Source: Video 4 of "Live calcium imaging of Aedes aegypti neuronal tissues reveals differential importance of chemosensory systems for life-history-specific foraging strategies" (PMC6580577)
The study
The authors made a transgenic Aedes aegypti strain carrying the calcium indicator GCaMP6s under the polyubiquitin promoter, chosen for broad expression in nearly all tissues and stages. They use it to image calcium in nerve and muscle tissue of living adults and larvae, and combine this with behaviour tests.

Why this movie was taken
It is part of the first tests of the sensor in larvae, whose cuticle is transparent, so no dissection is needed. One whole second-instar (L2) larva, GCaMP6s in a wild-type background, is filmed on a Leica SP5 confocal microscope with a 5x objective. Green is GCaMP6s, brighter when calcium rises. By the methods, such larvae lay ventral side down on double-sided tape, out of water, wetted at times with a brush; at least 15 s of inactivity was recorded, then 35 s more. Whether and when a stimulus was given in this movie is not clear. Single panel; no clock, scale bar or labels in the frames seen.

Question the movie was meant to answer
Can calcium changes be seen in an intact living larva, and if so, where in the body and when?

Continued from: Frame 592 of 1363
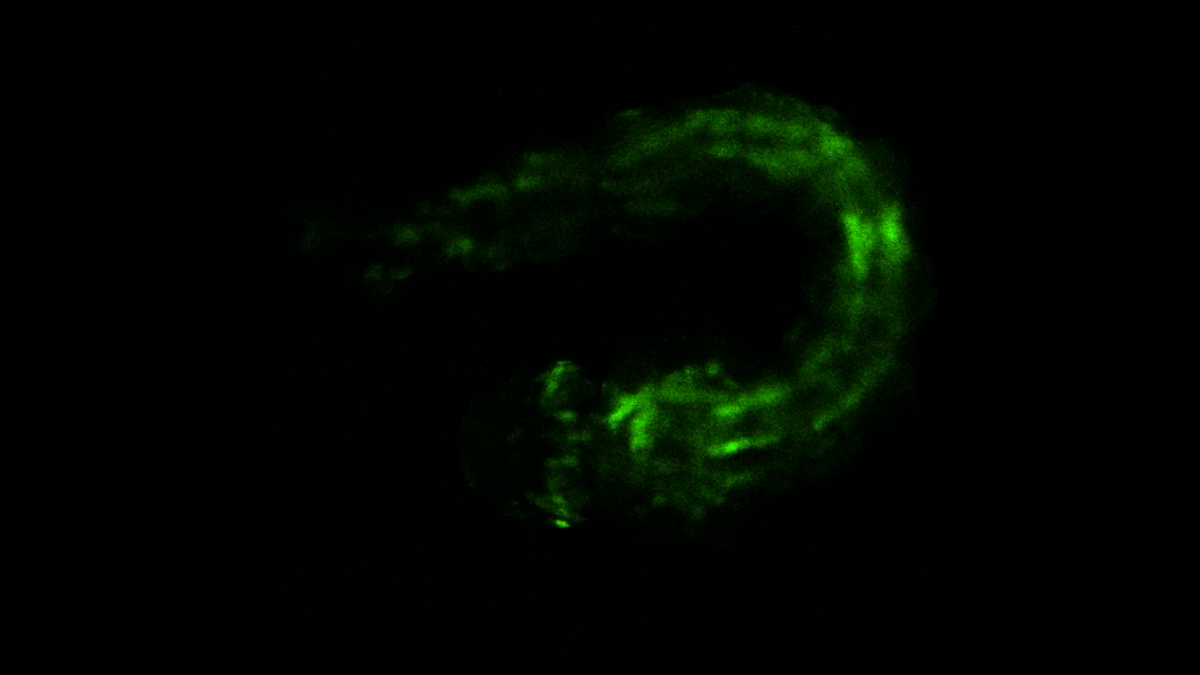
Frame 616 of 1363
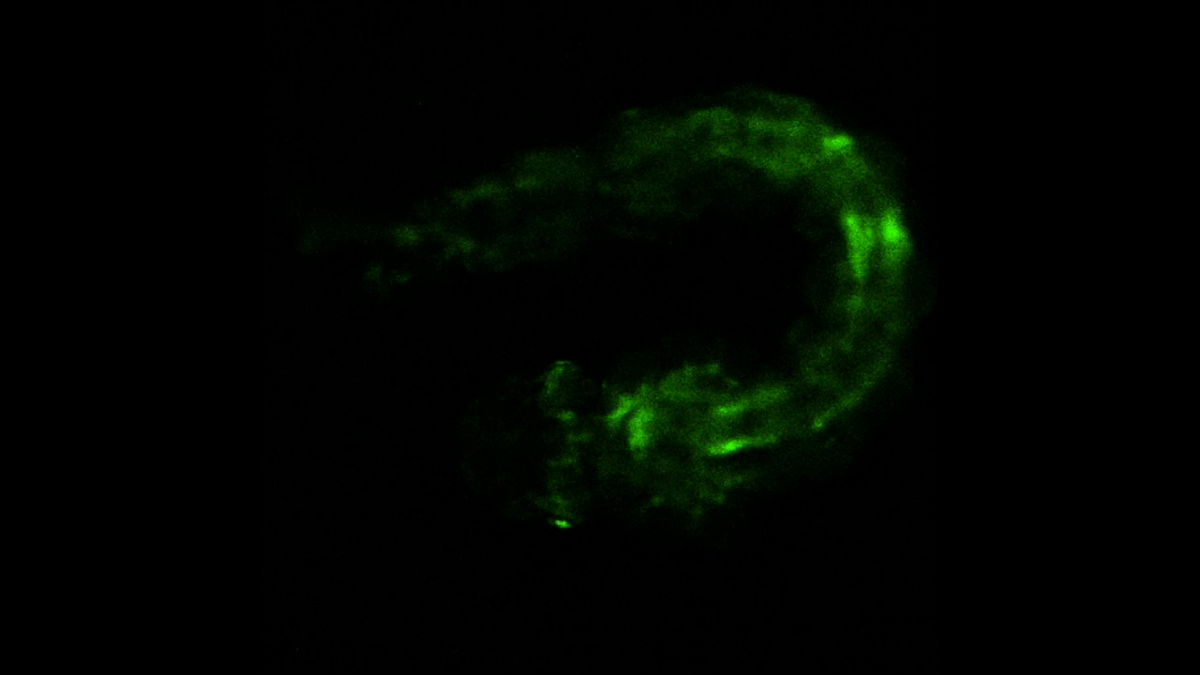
The larva's muscles keep relaxing together as calcium is pumped back into internal stores. GCaMP6s falls in the head bundles, by about a third, and in the headward limb of the front-thoracic pair, the inner thoracic streak, the long abdominal bands and the spots near the tail. In the abdomen and back of the head, fibres dim with little movement, which favours true calcium loss over a roll. The front thorax also slides back toward its resting position, so focus may add to the fading there. GCaMP6s decays slowly, so the muscle itself may have let go earlier.

The decline is selective: the second front-thoracic limb, the outer thoracic strip and the mid-abdominal patches stay bright, so a general loss of excitation light or bleaching is unlikely. On the outer side of the bend, just tailward of those patches, a compact spot sharpens again. It occupies the place and shape of a spot present since the start of the movie, and the signal around it does not rise overall. Displaced tissue settling back therefore explains it better than a new contraction.

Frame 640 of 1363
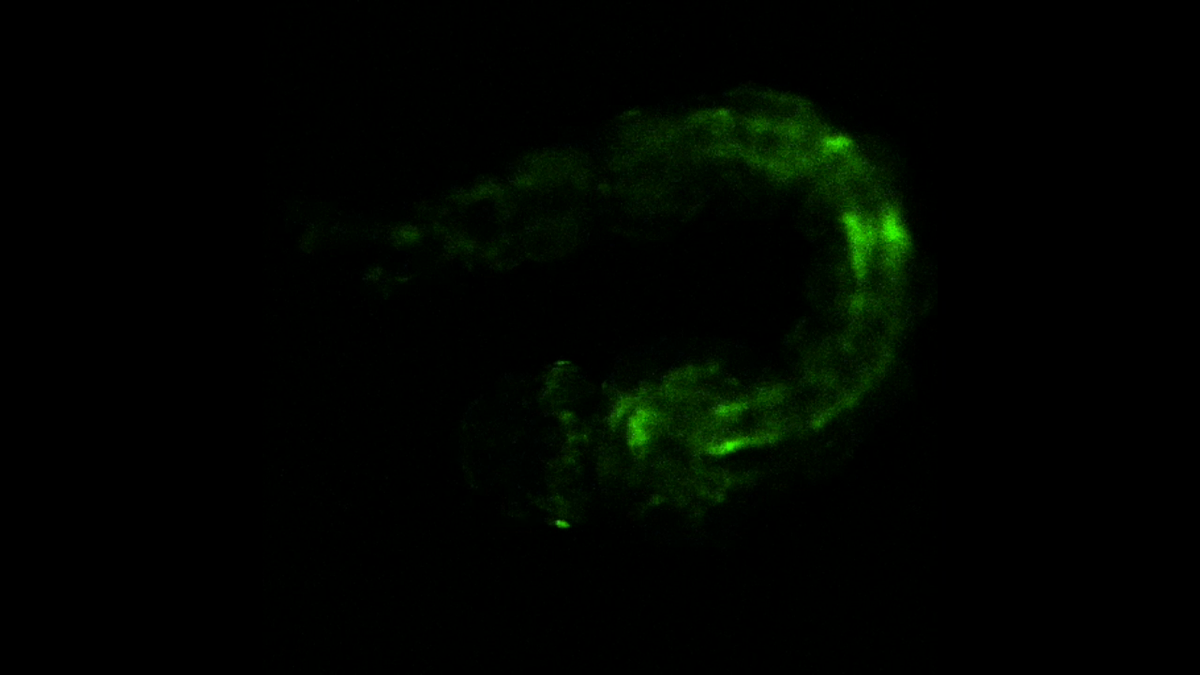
The larva's muscles are still clearing calcium, continuing the relaxation with no new activity visible. GCaMP6s fades further in the headward limb of the front-thoracic pair, the inner thoracic blocks and the tailward half of the inner streak, and clearly in the head bundles, which lose about a third of their remaining extra signal or more. These fibres dim nearly in place, while the neighbouring second limb and outer thoracic strip stay bright. A roll or focal drift would probably have disturbed them too, so true calcium loss is the better explanation. The whole-larva excess falls by about a third from one image to the next, as expected if calcium pumping and the sensor's slow decay together give a roughly exponential return, although the real time per image is unknown.

The signal that remains increasingly resembles the resting pattern, with the second limb, the outer strip and the mid-abdominal patches persisting. The compact spot tailward of those patches also stays at its resting place as active fibres fade around it, which fits stably bright tissue.

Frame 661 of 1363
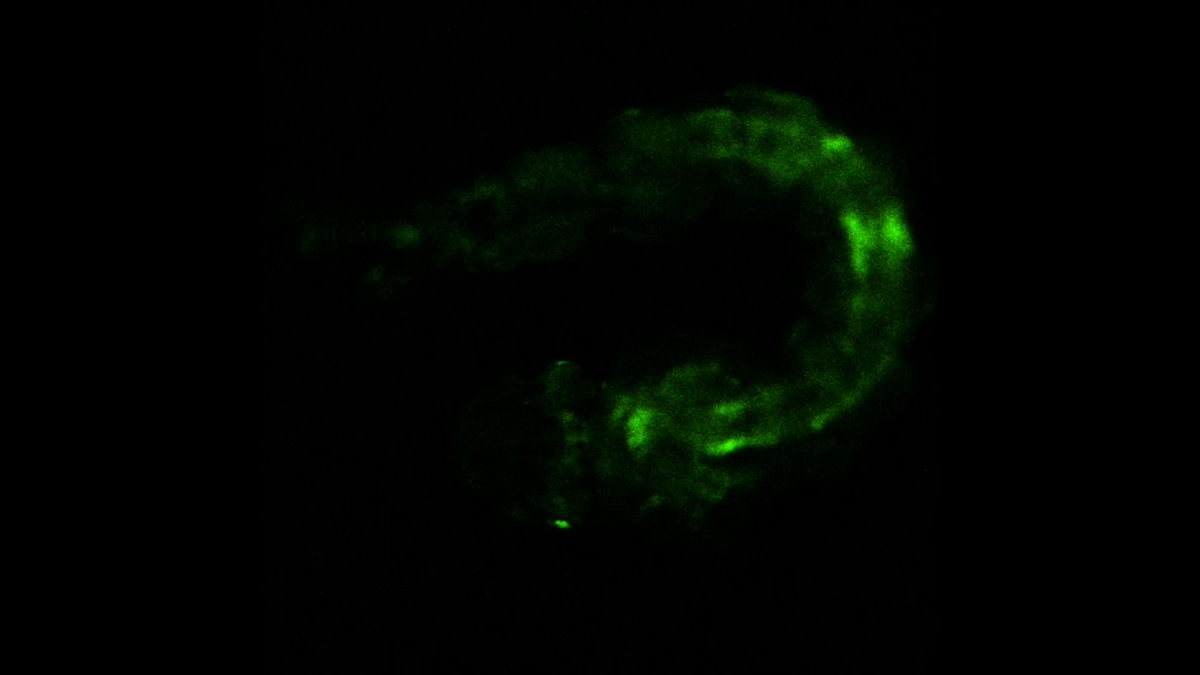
The larva is settling back toward rest. Its thoracic muscles are losing the last of their extra calcium, and no new contraction is visible. GCaMP6s dims a little more in the headward limb of the front-thoracic pair, the inner thoracic block and the tailward half of the inner streak, while the head bundles and tail spots fade slightly. The losses are smaller than in the previous step, as expected when calcium pumping and the sensor's slow decay near baseline. The fibres barely move, so loss of calcium still explains the thoracic fade better than a roll.

The second limb, outer thoracic strip, mid-abdominal patches and the compact spot tailward of them keep their signal, again suggesting stable expression or sustained calcium. Just tailward of that spot, the abdominal glow separates into a mesh around darker gaps. Fading muscle may be exposing the underlying tissue there, but a small focal shift could look the same, so this is not evidence of renewed activity.

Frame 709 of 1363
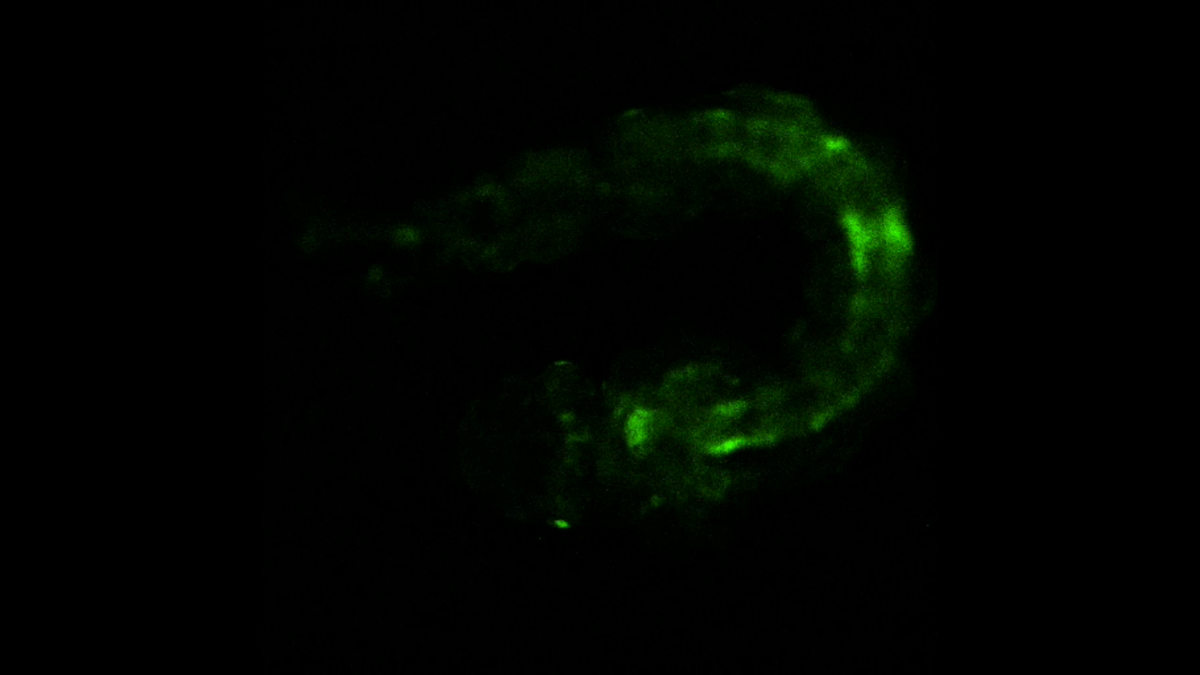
The larva is nearly back at rest: its muscles shed a little more calcium, and no new contraction appears. GCaMP6s fades slightly in the headward limb of the front-thoracic pair, the inner thoracic block and the streaks of the rear abdomen, while the mid-abdominal patches, compact spot and outer thoracic strip hold. The loss comes in small successive steps with fibres almost in place, which fits the tail of calcium clearance and sensor decay better than a roll. The steady patches again argue against general bleaching.

Small shape changes continue. The second front-thoracic limb becomes more compact, and the outer streak behind the thorax is less continuous. Tailward of the compact spot, the mesh flattens into bands lying along the body. Slack muscle settling, slight gut movement or focal drift could each cause this. No part brightens clearly enough to show renewed activity, so the earlier body-wide rise still looks like a single episode that recovers slowly.

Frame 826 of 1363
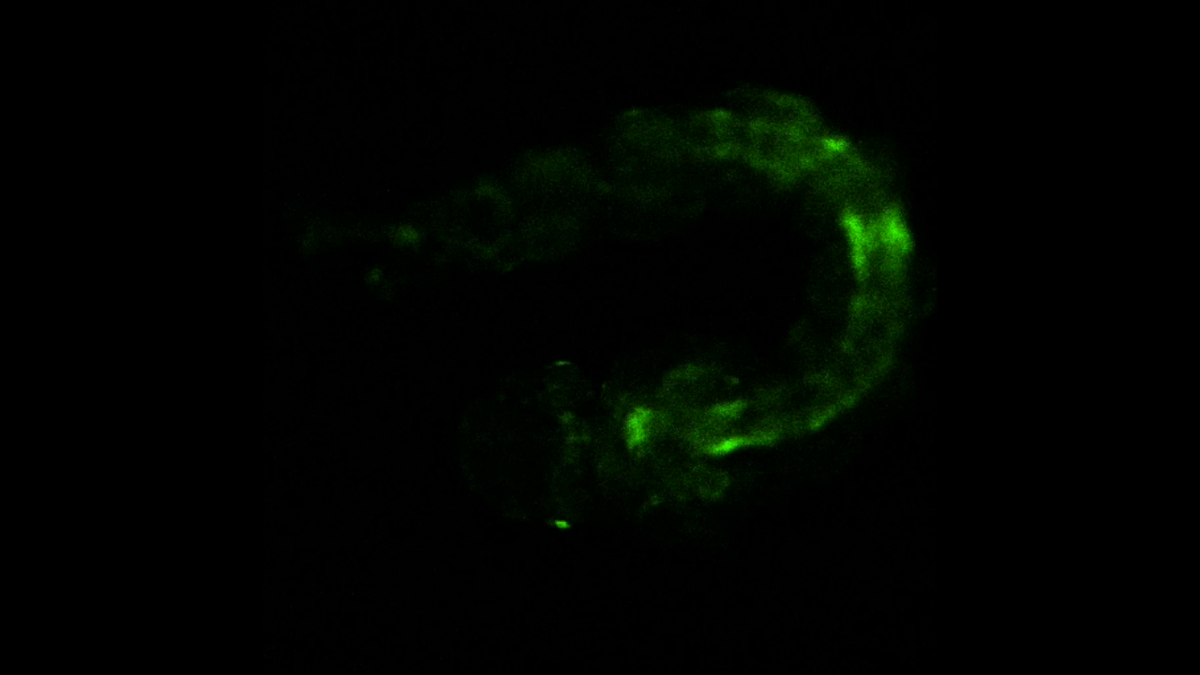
The larva has returned to rest: its muscles have cleared nearly all the extra calcium, and no new contraction starts over this longer interval. GCaMP6s dims only slightly, in the head bundles, the faint tissue around the front-thoracic limb and the inner thoracic block, with most of the difference close to flicker. The slowing fade fits calcium clearance and sensor decay levelling off at baseline, although slight bleaching could contribute to such small losses.

The second front-thoracic limb, outer thoracic strip, mid-abdominal patches and compact spot keep their shape, place and brightness. Their persistence long after the body-wide rise again favours strong expression, thick tissue or sustained resting calcium over leftover activity. The tissues have also stopped shifting, so the small shape changes of the last interval were probably the end of settling after the movement. Gut contractions large enough to reshape these structures are not seen, but activity in small neurons could still go undetected.

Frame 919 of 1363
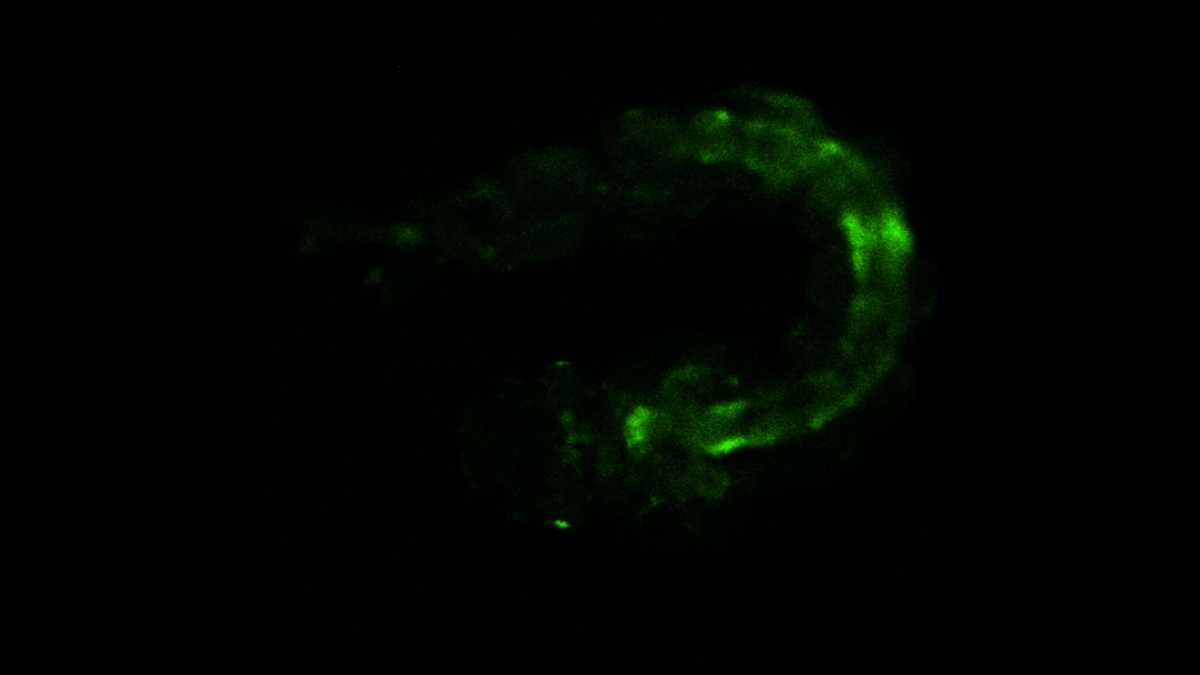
The larva's trunk muscles stay at rest, but a small, local movement begins in the mid-abdomen, probably in the gut wall or a few muscle fibres. Little changes until late in the interval. Then GCaMP6s brightens modestly in a patch about a segment or two tailward of the compact spot. By the current frame the compact spot has dimmed and spread along the body, the bands between them have rearranged, and the inner mid-abdominal patch is pinched partway along.

The C-bend and the thoracic strips hold almost still, so this is not a repeat of the body-wide activity. Local gut contraction, pushing tissue along the body, would fit movement inside an unmoving trunk. The brightening could be a local calcium rise, but because one spot fades as another gains, displacement or a change in focus explains it as well. The compact spot is therefore less fixed than I suggested, though its fading could also be movement. Whether this develops into a travelling wave is not yet shown.

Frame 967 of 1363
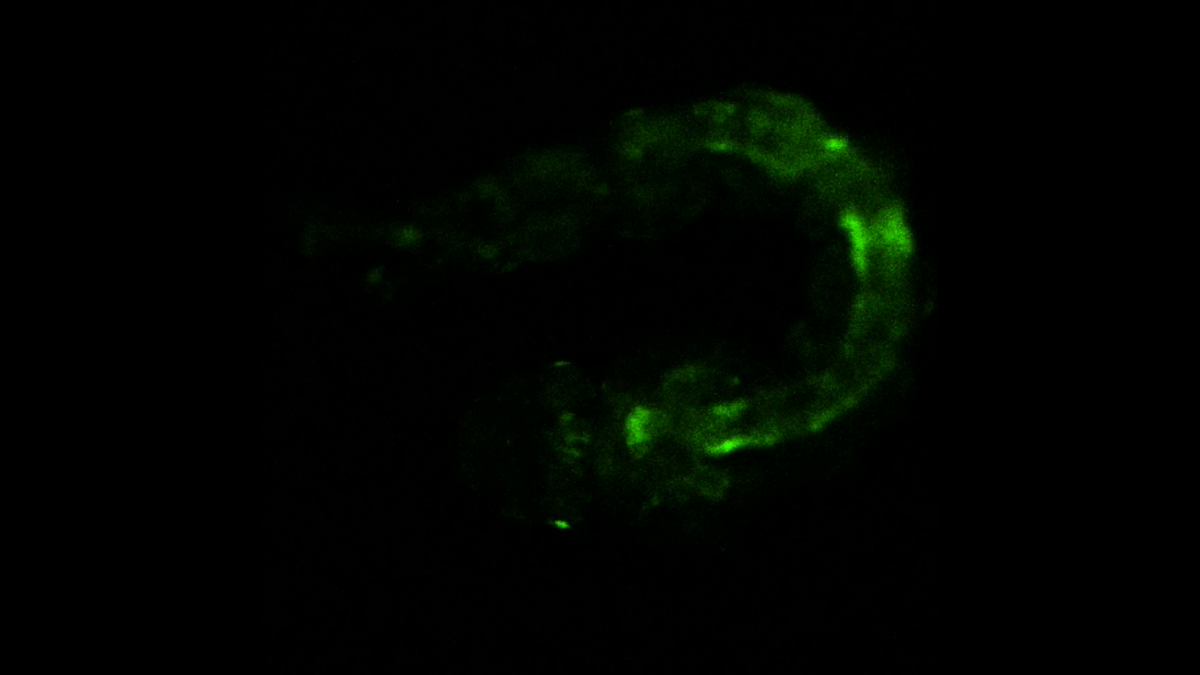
The mid-abdominal movement largely reverses, which fits a brief local contraction, probably of the gut wall, followed by relaxation, while new activity appears further tailward and in the head. The compact spot tightens and brightens again, the pinch in the inner mid-abdominal patch closes into one continuous strip, and the patch that had brightened tailward of them dims. A thin streak then lies along the inner margin there. By the current frame GCaMP6s about doubles in a small area about a segment further tailward, with the surrounding rear abdomen still.

Loss in one place followed by gain behind it could be a gut contraction travelling toward the tail, but two small steps are weak evidence, and tissue tilting through focus would look similar. The recovery of the compact spot shows that its earlier dimming was reversible, probably movement.

In the head, the midline cluster between the lateral spots brightens by about a quarter, much as it did just before the body-wide rise. Pharyngeal or other head muscle could do this. This time the paired head bundles and the trunk muscles stay near rest and the C-bend holds, so the body-wide rise has not recurred.

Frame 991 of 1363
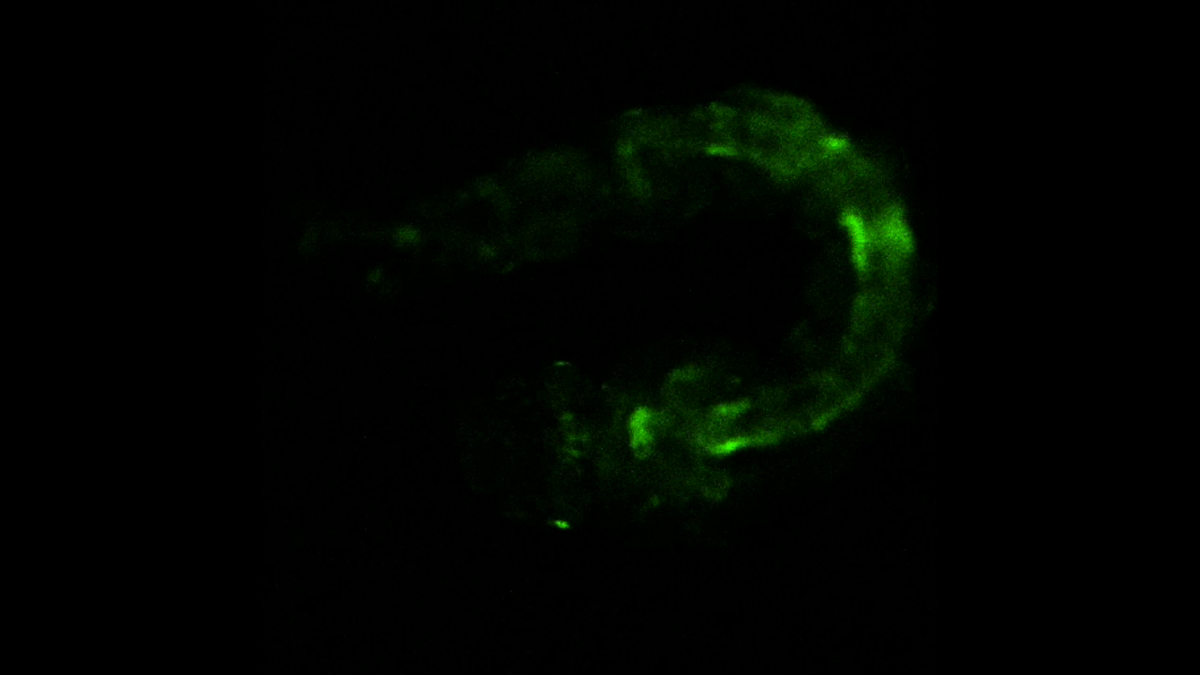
The mid-abdominal activity has probably moved on toward the tail, which strengthens the case for a slow, local gut contraction. The patch that doubled its GCaMP6s signal in the last note now extends inward as a narrow band across the body; the inner half doubles in turn, filling tissue that was nearly dark. A band at right angles to the trunk fits circular gut muscle, or a transverse body-wall fibre, better than the longitudinal muscle of the body-wide rise. It lies roughly two thirds of the way down the abdomen, where the bright tube fades, so it could be near the pylorus, the valve joining midgut and hindgut; both circular and longitudinal muscle serve the larval gut (PMC4726579). That identity is a guess. The tissue tailward of it hardly shifts, so a calcium rise is plausible, though a fold of gut sliding into focus could look the same.

The inner-margin streak just headward shortens and sharpens instead of fading, so this is not a clean travelling wave. The front-thoracic limb, thoracic strips and mid-abdominal patches all shift slightly, as if the gut were being pulled as one. The C-bend and head spots hold, and the head midline stays about a quarter above rest, so the trunk muscles as a whole remain at rest.

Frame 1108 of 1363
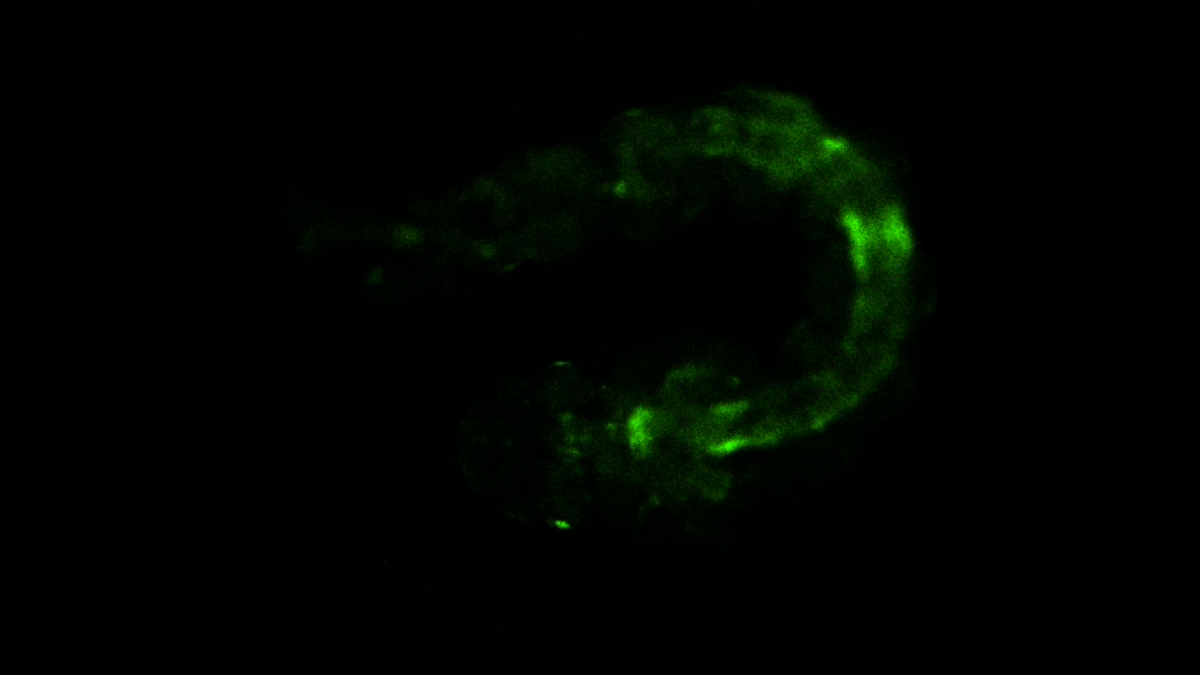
The mid-abdominal activity is winding down, probably as gut wall or a few muscle fibres relax and clear their calcium. GCaMP6s in the inner-margin streak fades over several successive images while the compact spot headward of it stays in place. A stepwise fade without wider displacement fits calcium pumping and slow sensor decay, although a thin fibre tilting out of focus could look similar.

Further tailward, the transverse band stays high at first, then begins to fade. A small spot appears in one image at its inner end, slightly tailward of it, at about three times rest, and then persists. Residual local calcium could explain it, but so could a fold of tissue bunching into focus. No new band forms behind it, so a tailward gut contraction, if that is what this is, stops here.

At the start of the interval the second front-thoracic limb brightens by about a fifth and a faint spot appears between head and thorax, while the head midline stays about a quarter above rest. The thoracic and mid-abdominal tissues drift back toward their earlier places. Small contractions of foregut or head muscle could link these changes, but focus shifts are not excluded. The C-bend and thoracic strips hold, so the trunk muscles remain at rest.

